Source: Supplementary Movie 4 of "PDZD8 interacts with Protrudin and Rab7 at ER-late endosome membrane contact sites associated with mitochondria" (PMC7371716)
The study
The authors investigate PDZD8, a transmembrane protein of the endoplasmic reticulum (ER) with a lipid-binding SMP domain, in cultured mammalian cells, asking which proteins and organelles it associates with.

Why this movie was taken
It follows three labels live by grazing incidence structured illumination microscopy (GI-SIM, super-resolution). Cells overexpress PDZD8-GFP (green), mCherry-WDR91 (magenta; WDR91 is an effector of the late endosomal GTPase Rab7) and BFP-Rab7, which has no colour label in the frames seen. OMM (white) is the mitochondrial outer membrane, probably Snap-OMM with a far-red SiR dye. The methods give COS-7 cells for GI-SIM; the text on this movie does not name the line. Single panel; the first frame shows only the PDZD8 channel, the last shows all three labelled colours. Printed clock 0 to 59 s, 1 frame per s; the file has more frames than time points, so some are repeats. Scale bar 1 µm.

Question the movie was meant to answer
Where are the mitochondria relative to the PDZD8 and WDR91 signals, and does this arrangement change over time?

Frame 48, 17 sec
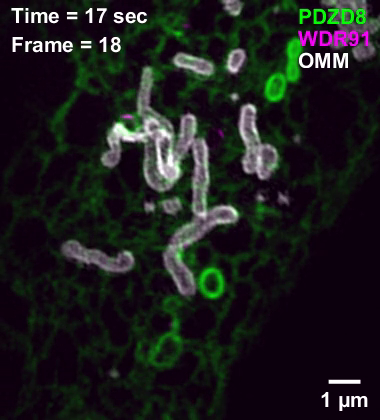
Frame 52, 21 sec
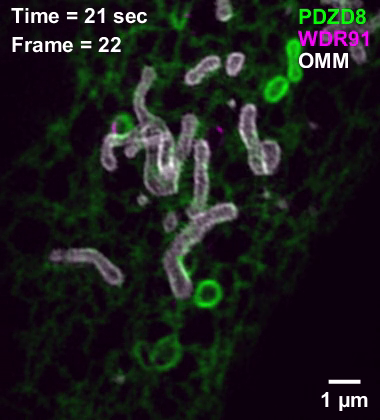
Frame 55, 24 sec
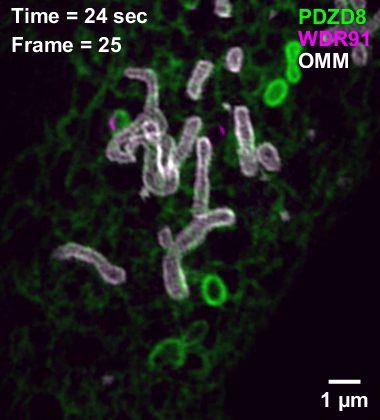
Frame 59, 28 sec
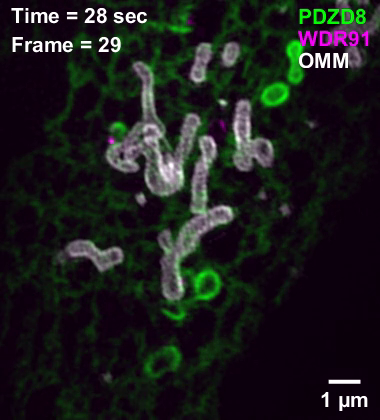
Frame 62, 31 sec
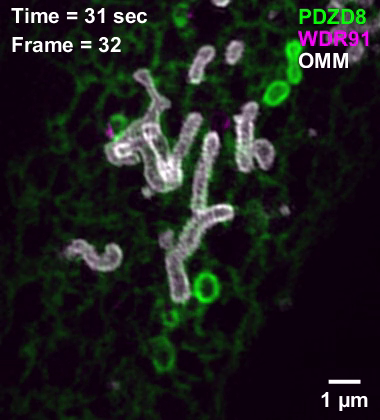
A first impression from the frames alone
A WDR91 patch moves around the rim of a late endosome that otherwise stays at one mitochondrial contact. Frames: between 17 and 40 s the PDZD8 ring mostly shifts by a fraction of a micron, with one brief outward excursion near 34 s. Its single WDR91 patch moves from the side opposite the mitochondrion to the flank, over the ring's face, to the corner beside the arm, to the far rim and back. Knowledge: WDR91 is recruited by Rab7 on the endosome membrane. Inference: either the organelle rolls inside its ER wrap, so the contact must slip, or WDR91 occupies a mobile or re-forming domain. Both argue against WDR91 being the fixed element of the contact. A wandering effector domain inside a persistent contact is not explained by the background.

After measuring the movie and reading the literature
A WDR91 cap switches sides on one endosome
On one endosome that stayed beside a mitochondrion, the WDR91 cap switched sides four times in 25 seconds and the PDZD8 coat thinned where the cap went, which may mean that the organelle rocks, although a cap that re-forms at a new place would look similar.

The observation holds for one endosome. From 17 to 42 s a single WDR91 patch can be followed on the PDZD8 ring beside the mitochondrial arm. It does not travel smoothly. It stays on top at 17-20 s, on the left at 21-31 s, on top at 32-33 s, on the left at 34-39 s and on top from 40 s. Each of the four switches covers 70-108 degrees between successive frames. At 26 s the patch lies over the ring's face. The ring stays within about 140 nm of the mitochondrial edge, whose direction changes slowly.

What cannot be tested comes first. Rotation needs a second fixed mark or faster 3D imaging. Rab7 is not displayed, and every turn happens between frames.

The first reader proposed rolling inside the ER wrap, or a mobile or re-forming WDR91 domain. PDZD8 marks the wrap, and its raw green tends to be thin where the patch is (r=-0.81, no circular shift as extreme; -0.80 without the two fastest frames). A stationary wrap is therefore unlikely. But the support for one body turning is incomplete. The green asymmetry has the expected sign in 23 of 26 frames. It reverses fully at only one of four switches, and the early left-side values probably include mitochondrial light. At 40-42 s the two sides only become equal. Green also correlates better one second after the patch than one second before (-0.67 against -0.46), which suits a cap that relocates with PDZD8 adjusting later. I put rocking at about 0.5 and relocation at about 0.33.

An orbiting vesicle fits the thin PDZD8 sector less well. Colour delay could exaggerate the offset at 32 and 35 s, but three of four switches come with ring steps of 0.13 µm or less. A PDZD8-poor WDR91 vesicle also shows its patch changing sides, by eye. Two further rings were too brief or hidden to measure. The other three movies have no WDR91.

The paper already shows complementary arcs and mitochondria on the PDZD8 side, so WDR91 lying off the contact is its own result. It does not describe the patch switching. Abrupt endosome rotation is known from nanorod tracking. What remains is one instance, in one endosome over 25 s, of a cap switching sides beside a kept mitochondrial contact, with cause and mechanism untested. Photobleaching half the cap, or fast 3D imaging with an internal fiducial, would decide.

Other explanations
1) WDR91 cap relocates or re-forms, PDZD8 adjusting afterwards (about 0.33). For: incomplete gap reversal, green correlating better 1 s after than 1 s before the patch, jumps between two sites, patch fading after 42 s as the ring looks fuller. Against: near-complete reversible transfer of WDR91 signal within 1 s. Untested: needs photobleaching of half the cap.
2) Separate WDR91 vesicle or bud moving around the ring (about 0.1). For: at 35-36 s the patch is 13-16 px from the centre of a 7 px fitted crescent. Against: that fit follows an open crescent; a bystander would not explain the thinner PDZD8 beside it.
3) Channel delay, codec or unmixing (about 0.07 for the whole effect). For: channel order and delay are not given; fast steps at 32 and 35 s; mitochondrial white adds to raw green. Against: correlation survives dropping those frames (-0.80); the patch neither leads nor trails consistently (mean cosine -0.04, 21 steps); three of four switches come with ring steps of 0.13 µm or less.
4) The mitochondrial arm turns and carries the ring (small). Against: its direction changes slowly and does not jump at switches.

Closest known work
PMC11304332 (opened) is nearest for the motion: nanorod-loaded endosomes make discontinuous 3D rotations in pause and run (mean azimuth change 25 and 36 deg; wobble about 39 deg), attributed to motor exchange. It has no WDR91, ER wrap or mitochondrial contact. PMC7371716 (source, opened) is nearest for the pattern: complementary WDR91/PDZD8 arcs with mitochondria on the PDZD8 side, not described as turning. Left as new: on one endosome the WDR91 cap switches sides and the PDZD8 thin sector changes with it beside a kept mitochondrial contact. Search openings only, not opened: PMC5638882 (rotation of endocytic nanorods), PMC9512794 (rotation sensors in phagosomes), PMC4752818 (dynein microdomains on phagosomes).

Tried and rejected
Free-radius ring fit: many radii stuck at the 6 px bound, replaced by seeded fits checked on overlays. Patch as a motor-pulled leading edge: cosines 0.9-1.0 at 1-5 s but 0.04 overall and -0.04 for 17-42 s. First sector statistics stopped on NaN, redone on raw green. Automatic patch angle on the PDZD8-poor vesicle merged with mitochondria, so only a visual reading is kept. Earlier wording that the whole pattern moves together was narrowed: the gap reverses fully at 1 of 4 switches. Small and top rings as replicates: too brief or partly out of view to measure.

